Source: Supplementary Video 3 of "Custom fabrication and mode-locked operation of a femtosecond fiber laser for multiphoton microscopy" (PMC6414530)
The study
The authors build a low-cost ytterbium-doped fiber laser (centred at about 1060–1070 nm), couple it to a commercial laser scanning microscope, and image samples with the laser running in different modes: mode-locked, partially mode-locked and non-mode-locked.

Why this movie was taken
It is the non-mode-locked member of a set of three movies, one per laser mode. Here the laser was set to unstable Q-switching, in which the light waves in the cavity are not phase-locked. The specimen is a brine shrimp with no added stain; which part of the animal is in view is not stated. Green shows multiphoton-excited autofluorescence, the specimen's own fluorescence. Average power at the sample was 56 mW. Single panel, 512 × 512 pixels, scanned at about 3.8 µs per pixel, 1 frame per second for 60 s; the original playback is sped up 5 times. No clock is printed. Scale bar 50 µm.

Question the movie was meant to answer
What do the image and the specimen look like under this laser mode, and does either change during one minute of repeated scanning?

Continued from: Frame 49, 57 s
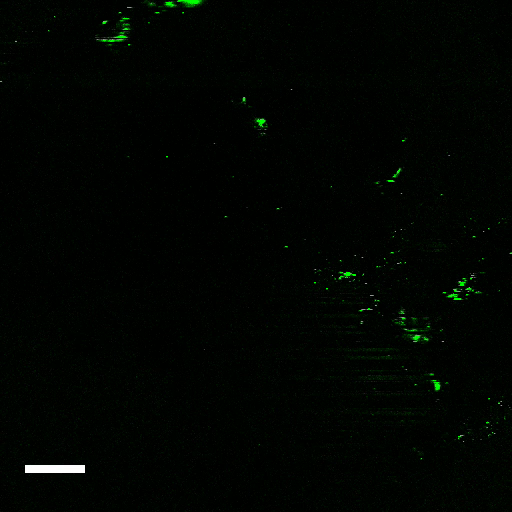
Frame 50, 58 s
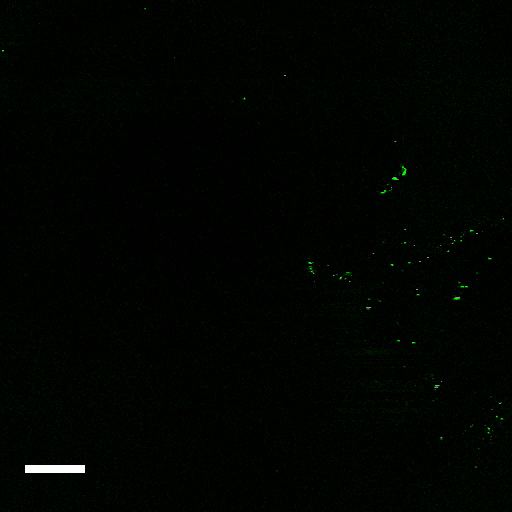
The burns are dying down across the animal as the glow of its tissue almost disappears, so blocked or misdirected light now looks more likely than exhausted tissue. At the far end of the extension, the saturated patches that outlasted others at 57 s are gone. The compact burns near the body and side projection shrink to specks.

A very faint, striped glow stays in place only in the half of the broad body facing the side projection, so at least some fluorescent tissue remains there and the darkening is still sweeping across from the other margin. A bubble spreading in the light path would produce such a front. Weaker Q-switched output could also stop hot spots from saturating, but would not darken one side first.

Heating or emission continues at a few sites. One chain about 25 µm long barely moves, at the edge of the large dark zone, while specks line up over roughly 80 µm on the side-projection side, perhaps along a bubble rim, debris or absorbing cuticle. This dimming gives no sign of repair, and bleaching may contribute.

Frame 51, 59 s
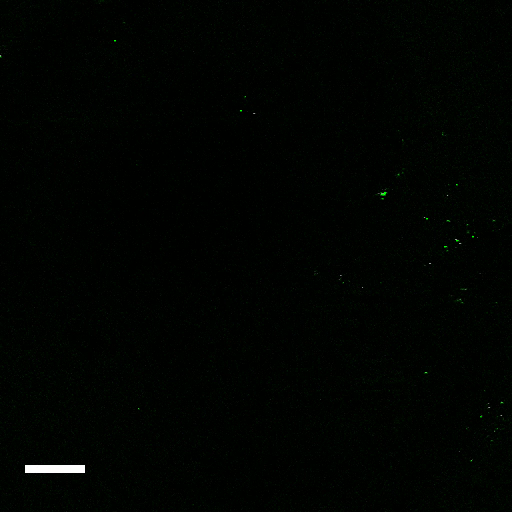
The animal's glow sinks almost to background, and the last burns keep dying down. Of the chain that still spanned about 25 µm at 58 s, only its body-facing end stays bright, as a focus about 8 µm across. The burns on the nearby body margin drop to specks, and the line of specks on the side-projection side becomes a loose scatter. One focus there holds its place, so weak heating or emission continues at a few absorbing sites.

Faint streaks at most remain in the broad body. Where the body glowed, the field is now darker than the surrounding fluid, whose faint background has hardly changed. Loss of fluorescence alone should not take tissue below fluid, so a bubble or other local shade over the animal fits best. The movie ends without the glow returning, so fluorophore lost beneath it cannot be excluded.

Over the minute, repeated scanning in this mode brought shifting, burn-like damage that earlier outlasted many dropouts. Neither repair nor limb movement was visible, and the animal's survival remains unknown.

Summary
The animal's own molecules glow under multiphoton excitation, showing a broad body, a side projection and a dimmer extension at 0 s. Q-switched bursts probably heat absorbing cuticle or pigment faster than heat can escape. Its proteins would then denature and char, and the char would absorb more light.

Saturated burn-like spots appear one after another from the first scan to 8 s and spread along tissue edges by 22 s. Some tissue brightens several-fold before it burns. The burns form a mass about 100 µm across at 28 s and reach the broad body's margin by 27 s. From 31 to 50 s they repeatedly hollow, scatter, shift and re-form. Meanwhile tissue is pushed about: the side projection dims and moves aside by 33 s, and one margin burn travels about 95 µm outward between 8 and 52 s. A round zone darker than the surrounding fluid reaches nearly 300 µm across by 46 s, most likely a gas bubble. The body's interior keeps roughly three quarters of its glow at 52 s. Glow and burns then fade from one side of the body to the other, almost to background by 59 s, and do not return. A bubble or other shade over the body explains this better than a weaker laser or sudden bleaching, though lost fluorophore remains possible. No limb beating or repair is visible.

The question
Yes, both change. The image changes because autofluorescence is cut by dropped scan lines from 0 s, in a pattern that varies between frames. The specimen almost certainly changes too, because burn-like lesions are extensive at 28 and 39 s, tissue is displaced, and both outlast the dropouts. The companion movies show the same field in mode-locked and partially mode-locked operation. There the animal stays in place, with no burns, no dropped-line bands and steady brightness over 60 frames. This points strongly to the laser mode, although the power used in those movies is not given here. The animal does not move in them either, so it was probably already dead or immobilised. Saturation cannot separate char fluorescence from plasma or thermal emission, and the final shading hides the tissue, so the extent of permanent damage is unclear.

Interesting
First, many burns ignite along margins, sometimes over 100 µm from large lesions (27 to 38 s), while the body's interior keeps glowing. The first spots, though, lie inside the extension, and burn sites are not where the gentler modes show the brightest autofluorescence, so the absorber is probably not the main fluorophore. Pigment, thick cuticle or trapped debris are candidates. I am fairly sure of the pattern, not the absorber. Compare pigmented with bleached animals and cleaned with uncleaned ones, then map absorption before scanning.

Second, dark centres open within the burns and refill within seconds (33, 41, 44 to 46 s), and several voids, ending with the large round one, are darker than fluid. Gas bubbles pushing hot debris and tissue would explain this, and I am fairly confident. Elsewhere, long-lived bubbles in over-scanned tissue are attributed to vaporisation around carbonised particles (PMC4208781). Small gas bubbles left by femtosecond pulses last seconds when protein is present (PMC9643501). Fast transmitted-light imaging could show them, and spectra or lifetimes could separate char fluorescence from emission.

Third, the side projection loses its glow well before the body. On shared scan lines its original place falls to background by 33 s while the body hardly changes, and a fainter band of it shifts by up to 45 µm toward the body's far end by about 40 s. Displacement is clear; bleaching, defocus or tissue loss may add to the dimming. Gentle mode-locked z-stacks before and after, plus histology, would distinguish them.

